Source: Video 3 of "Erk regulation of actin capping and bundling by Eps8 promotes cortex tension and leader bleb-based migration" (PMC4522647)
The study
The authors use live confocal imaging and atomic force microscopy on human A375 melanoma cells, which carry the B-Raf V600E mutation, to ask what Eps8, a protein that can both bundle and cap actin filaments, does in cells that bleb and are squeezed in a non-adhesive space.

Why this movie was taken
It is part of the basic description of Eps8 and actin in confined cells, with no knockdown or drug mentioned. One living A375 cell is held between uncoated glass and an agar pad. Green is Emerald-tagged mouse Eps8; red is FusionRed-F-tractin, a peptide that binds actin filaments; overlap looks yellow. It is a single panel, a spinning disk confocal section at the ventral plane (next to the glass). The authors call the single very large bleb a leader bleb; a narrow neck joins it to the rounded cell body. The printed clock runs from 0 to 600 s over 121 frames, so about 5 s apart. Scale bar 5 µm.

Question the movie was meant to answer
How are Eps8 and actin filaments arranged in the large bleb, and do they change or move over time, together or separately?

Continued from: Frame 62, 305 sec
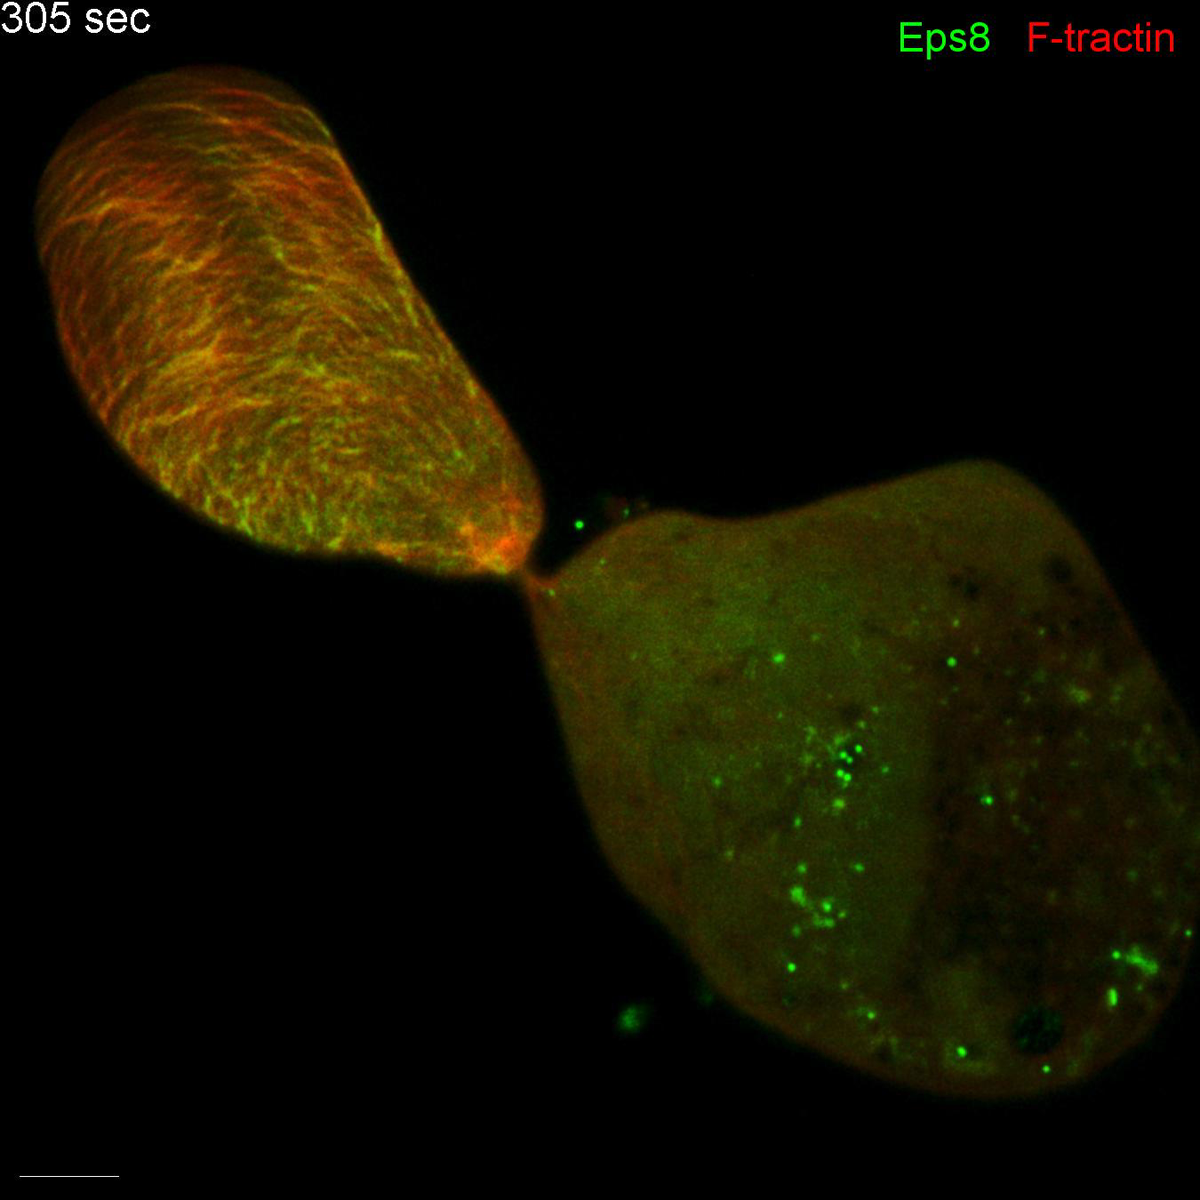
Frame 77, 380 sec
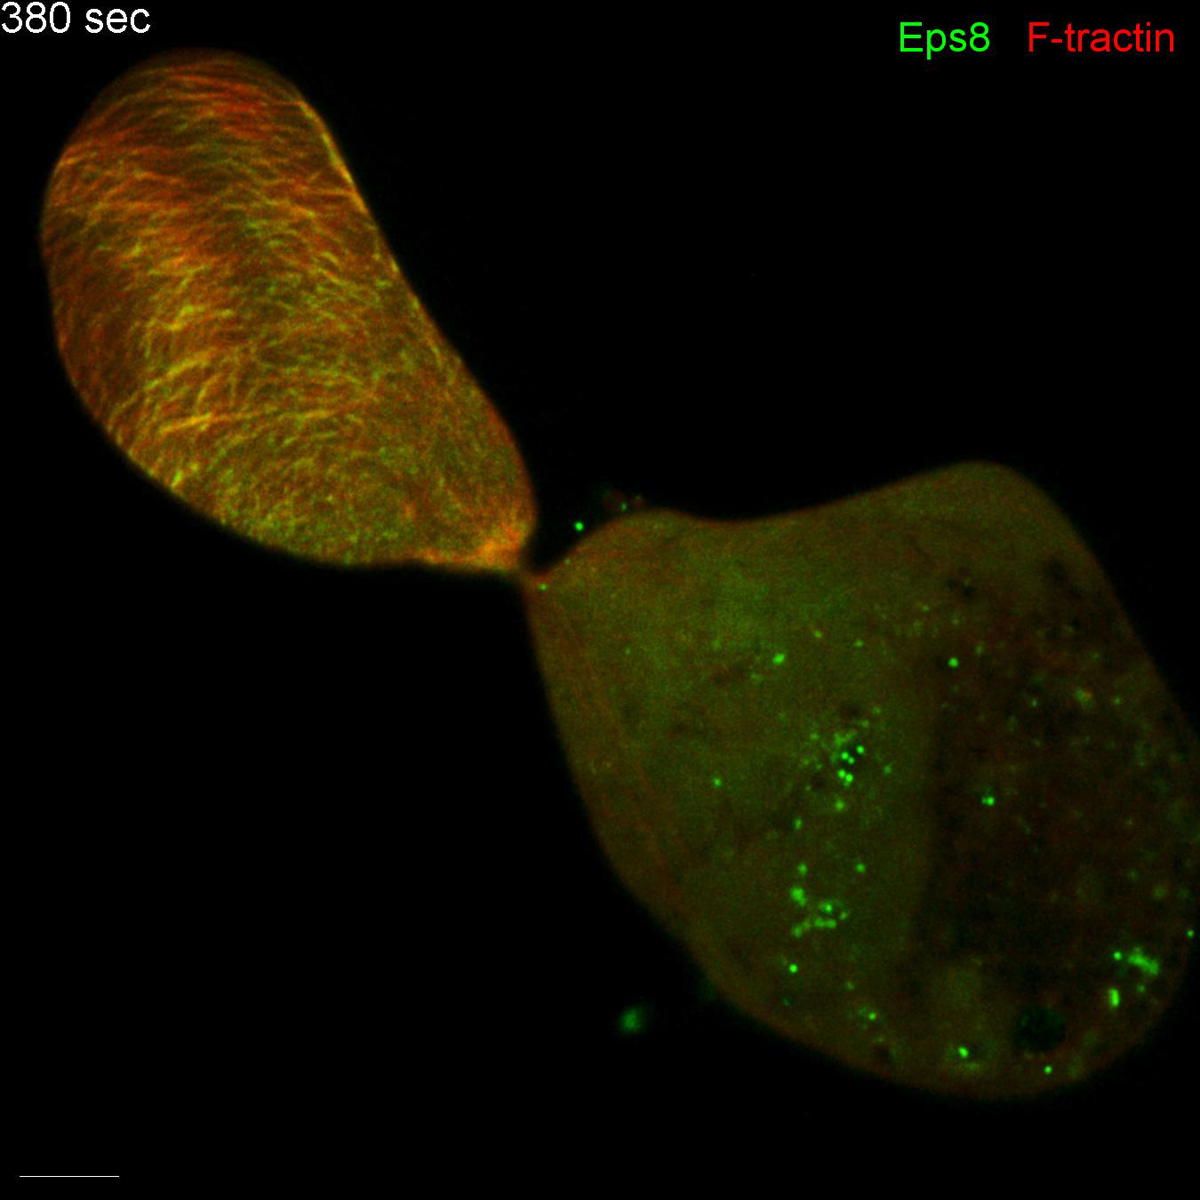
The leader bleb's flow has fallen to about 2 µm/min, less than half its early speed, and its most prominent Eps8-labelled bundles now lie farther upstream. A mid-bleb group of actin-rich bundles moves just under 3 µm toward the neck in 75 s, and Eps8 marks it more strongly. Meanwhile the coarse Eps8 streaks on the basal flank give way to a finer, dimmer meshwork. The Eps8-rich zone is therefore less fixed than it seemed: if loading takes a few minutes, slower cortex would acquire Eps8 nearer the tip, and fewer labelled bundles would reach the base. Basal disassembly could also break them up. Bleaching is a poor explanation, since body puncta stay bright.

The neck focus shrinks and dims in actin into a small wedge, and no comparable focus replaces it, so filaments there are probably being lost faster than they arrive. The wedge now holds almost as much Eps8 for its actin as the cortex around it, so low relative Eps8 belonged to the large foci rather than to the neck itself.

The tip advances by 0.4-0.8 µm and gains actin, while Eps8-poor bundles still populate the region behind it. Faint actin strands remain in the body beside the neck.

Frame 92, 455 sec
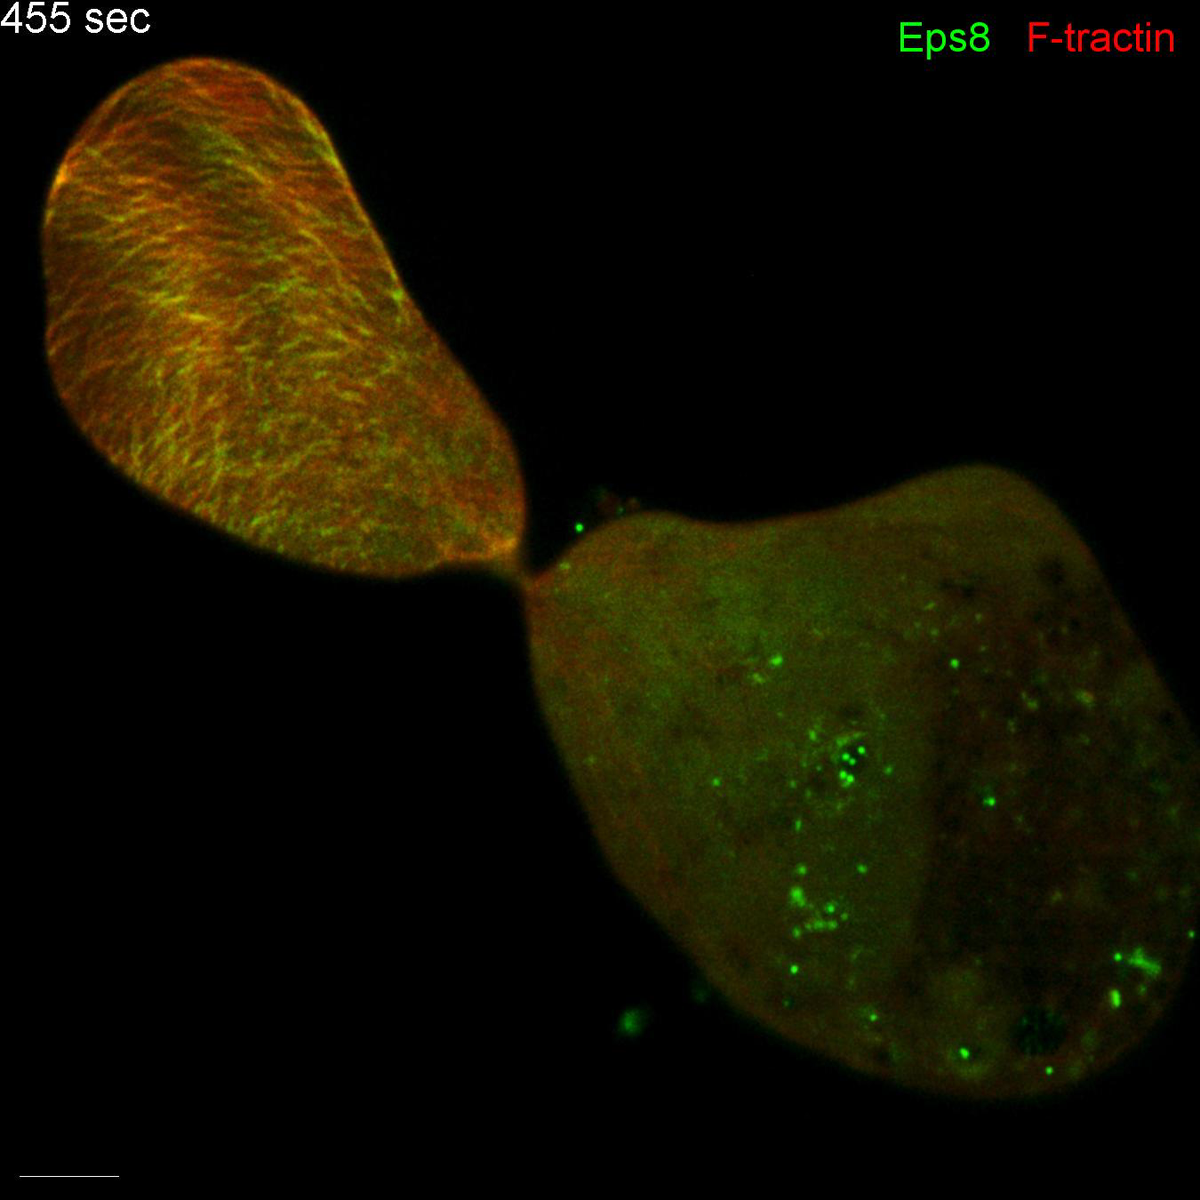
The leader bleb keeps flowing slowly without growing: mid-bleb bundles carrying both Eps8 and actin still move together toward the neck at about 2 µm/min, slightly slower by the end, while cortex nearer the tip moves at only about 1.2 µm/min. The tip slips back about 0.3 µm, so the small advances noted earlier were partly fluctuation. As it retreats, one flank bulges out by about 0.7-0.9 µm in the middle and outer bleb while the opposite flank draws in, and the bleb widens overall. Cytoplasm may be shifting sideways into a slacker stretch of cortex, though pivoting of the bleb probably adds to the change.

The neck's actin wedge thins to a narrow band with weak strands converging on it, so gathering stays in its quieter phase. Its Eps8 now matches the surrounding cortex in proportion to actin. On the basal flank, coarse crosswise bundles give way to finer, steeper ones, probably turned by converging flow or replaced by new arrivals.

Eps8 now labels bundles over more of the bleb, including near the tip, where a flank streak rich in both markers persists and barely moves. Loading thus reaches farther upstream, in cortex that now leaves the tip slowly. The body's actin strands fade again, but its Eps8 puncta stay put.

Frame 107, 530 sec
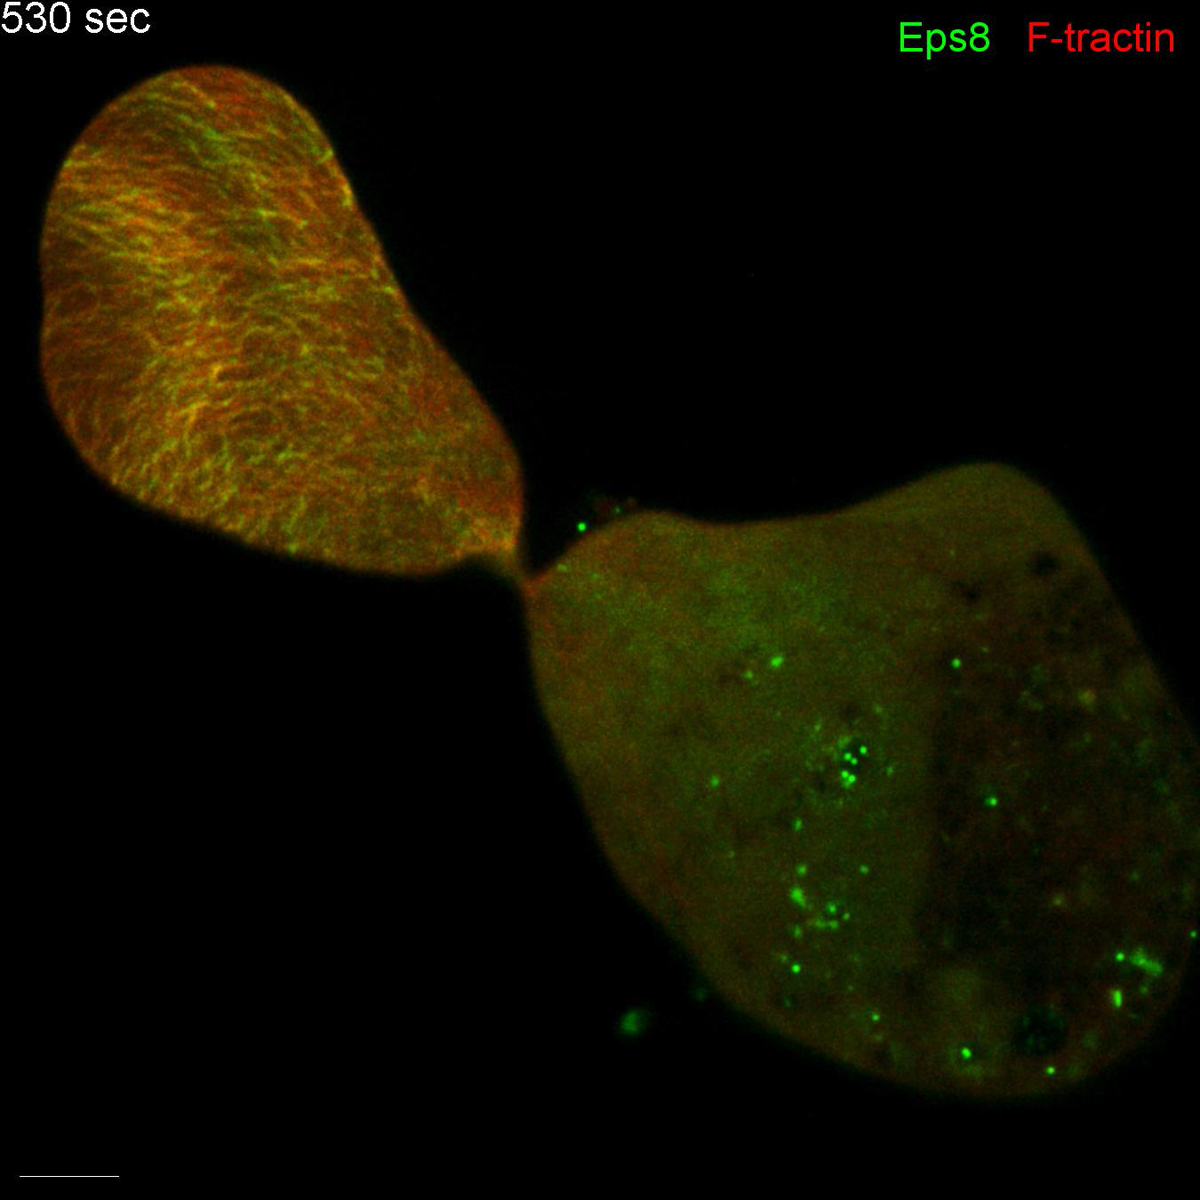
The leader bleb renews its cortex ever more slowly, with flow down to about 1.3 µm/min in mid-bleb and 0.7 µm/min near the tip for both markers. The tip slips back only about another 0.3 µm, while one flank keeps bulging in mid-bleb. On the basal flank, steep Eps8-rich bundles stand out again around 505 s, then give way to a finer meshwork by 530 s. At this speed they move only about half a micrometre in that time, so they probably come apart, slide or turn in place rather than being swept away.

In mid-bleb, long crosswise bundles become shorter, wavier and partly looped while both markers still largely follow the same filaments. Compression by the converging flow could bend them, or partial disassembly could leave a looser mesh. The flank streak near the tip, which I called persistent, fades almost in place, so it was a temporary accumulation.

Weak strands still fan into the small actin spot at the neck, which is no longer low in Eps8 for its actin, and no large focus forms, so gathering stays quiet. The balance of Eps8 to actin is becoming nearly even along the bleb. The body's brightest Eps8 puncta barely move, so the remodelling is confined to the bleb.

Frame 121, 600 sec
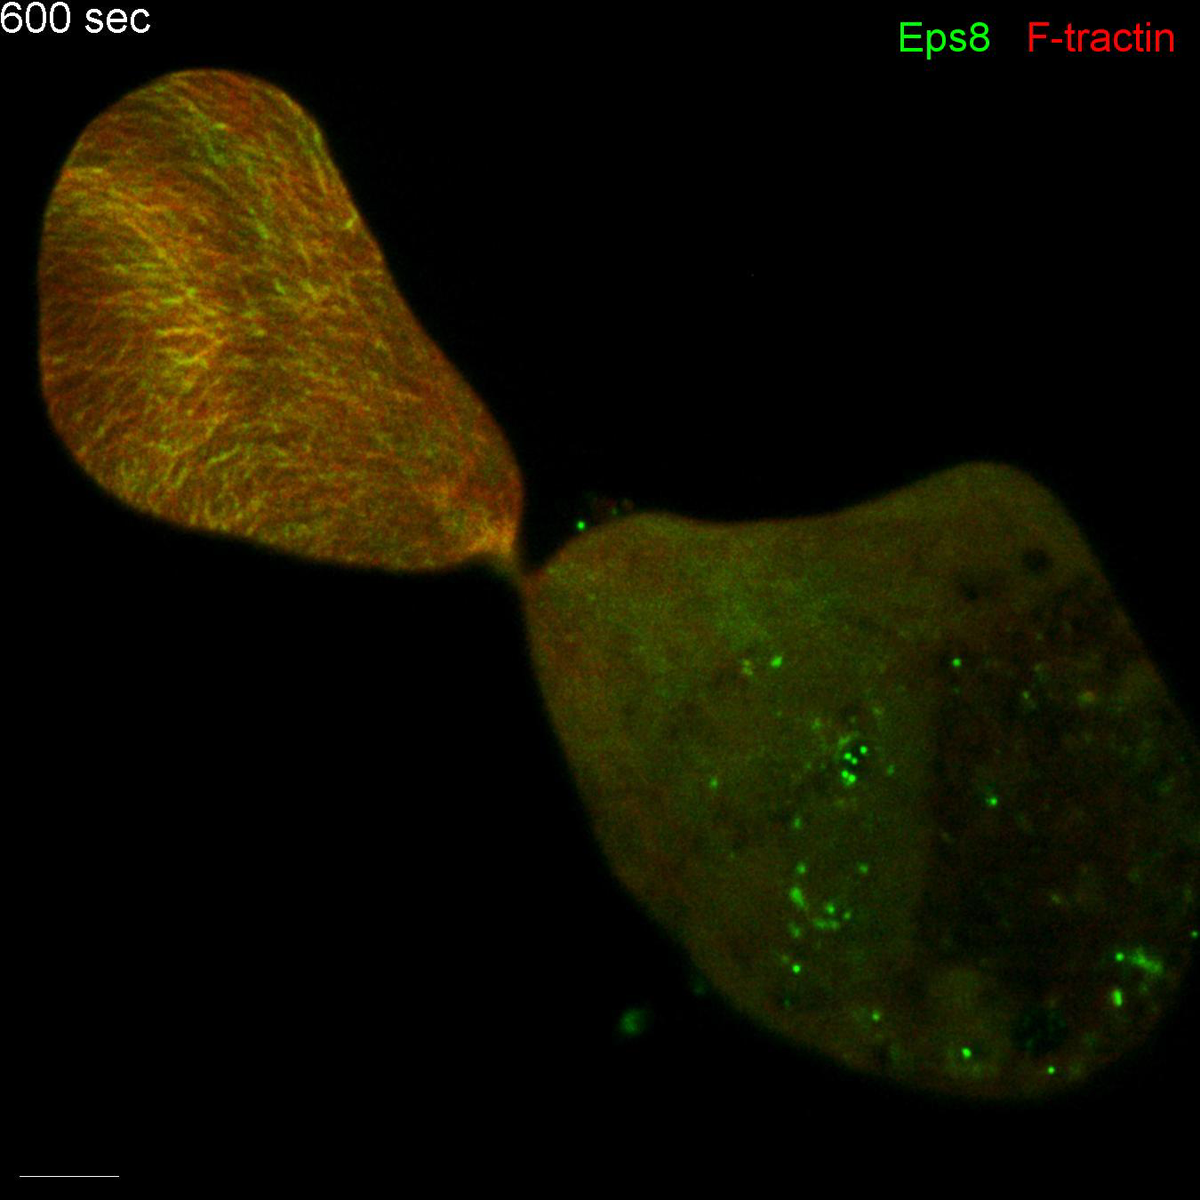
The leader bleb keeps reworking its cortex to the end, but the flow has dropped to about 1 µm/min, roughly a quarter of its early speed, and the tip moves back by only 0.1-0.2 µm. Mid-bleb, bundles from the flank draw into a loose fan by about 565 s, and the fan is still there at 600 s. Curled filaments on that flank give way to straighter ones pointing inward. Myosin contraction or converging flow could align them. This fan carries both markers, as the early foci did while still upstream, so gathering filaments does not by itself exclude Eps8; those foci lost it, relative to actin, nearer the neck.

The basal flank's coarse Eps8-rich bundles shrink into a finer, dimmer meshwork, and the neck keeps only its small actin spot, with Eps8 in the same proportion as elsewhere. The body's puncta stay put.

Over ten minutes, Eps8 and actin move together toward the neck and slow together, while Eps8, at first concentrated on basal filaments, ends almost evenly matched to actin along the bleb. That fits binding to moving filaments with turnover, where slower flow leaves more time to load near the tip, though exchange was not measured directly, and bundling cannot be separated from capping here.

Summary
A confined melanoma cell maintains a leader bleb whose cortex flows from tip to neck while the flow progressively slows. In mid-bleb, Eps8 and actin move at about 4-5 µm/min until roughly 170 s, 2.5 µm/min at 305 s, 2 µm/min at 380 s and 1 µm/min by 600 s, while body puncta barely move. Early on, the network slows sharply near the base, where cortex converges. Known blebbing mechanics suggest that myosin II drives this flow, but neither myosin nor assembly was labelled.

At 0 s the tip is actin-poor, Eps8 is strongest in the basal half, and a star-shaped actin focus sits near the neck. By 90 s mid-bleb bundles curve and buckle. Foci and a transient cable form and collapse until about 305 s, then gathering at the neck subsides. Actin fills the tip, and by 530-600 s the balance of Eps8 to actin is nearly even along the bleb.

The neck narrows from about 5 to 1.5 µm and moves about 4.5 µm tipward, mostly by 305 s. The bleb shortens from 34 to 31 µm but widens from 17 to 19.5 µm, so its area in this plane hardly changes: it is reshaped rather than retracted.

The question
The movie answers this well for arrangement and movement. Eps8 lies along cortical filaments, most strongly in the basal half at 0-90 s, then over much of the bleb at 305-600 s. Eps8 and actin patterns move together, at matching speeds in every interval, and slow together. Their amounts vary separately: cortex arriving from the tip gains Eps8 relative to actin, and foci lose Eps8 relative to actin as they near the neck (0-90 s and 90-305 s). This suggests binding with turnover, but exchange was not measured. The movie cannot tell bundling from capping, or show whether Eps8 is needed for the flow.

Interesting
1. The flow falls to about a quarter of its early speed while total bleb actin signal stays nearly constant. Weaker contraction is one guess, as foci stop forming. Slower filament removal is another: inactivating cofilin-1 halves flow in leader blebs (PMC8253594), but here actin at the neck declines instead of building up. The tightening neck or light damage could also contribute. I am sure of the slowing, not its cause. Labelled myosin, lower light dose and laser cutting of the neck would test these.

2. The actin-poor tip fills with bundles and the Eps8 gradient flattens as the flow slows. If filaments assemble and load Eps8 over a few minutes, a slower conveyor would do both nearer the tip. I am fairly sure of the change, though focal height could contribute, and unsure of the link. Speeding or slowing the flow, with photobleaching of Eps8 at tip and base, would test it.

3. Early foci carry Eps8 while upstream but lose it relative to actin as they condense at the neck, whereas the small neck spot after about 380 s does not show this deficit. Fast compaction may strip Eps8 by disassembly or competition with myosin. I am moderately sure of the difference, although F-tractin may favour some filaments. A second actin probe, labelled myosin and mild myosin inhibition would help, as would bundling- or capping-deficient Eps8 mutants.

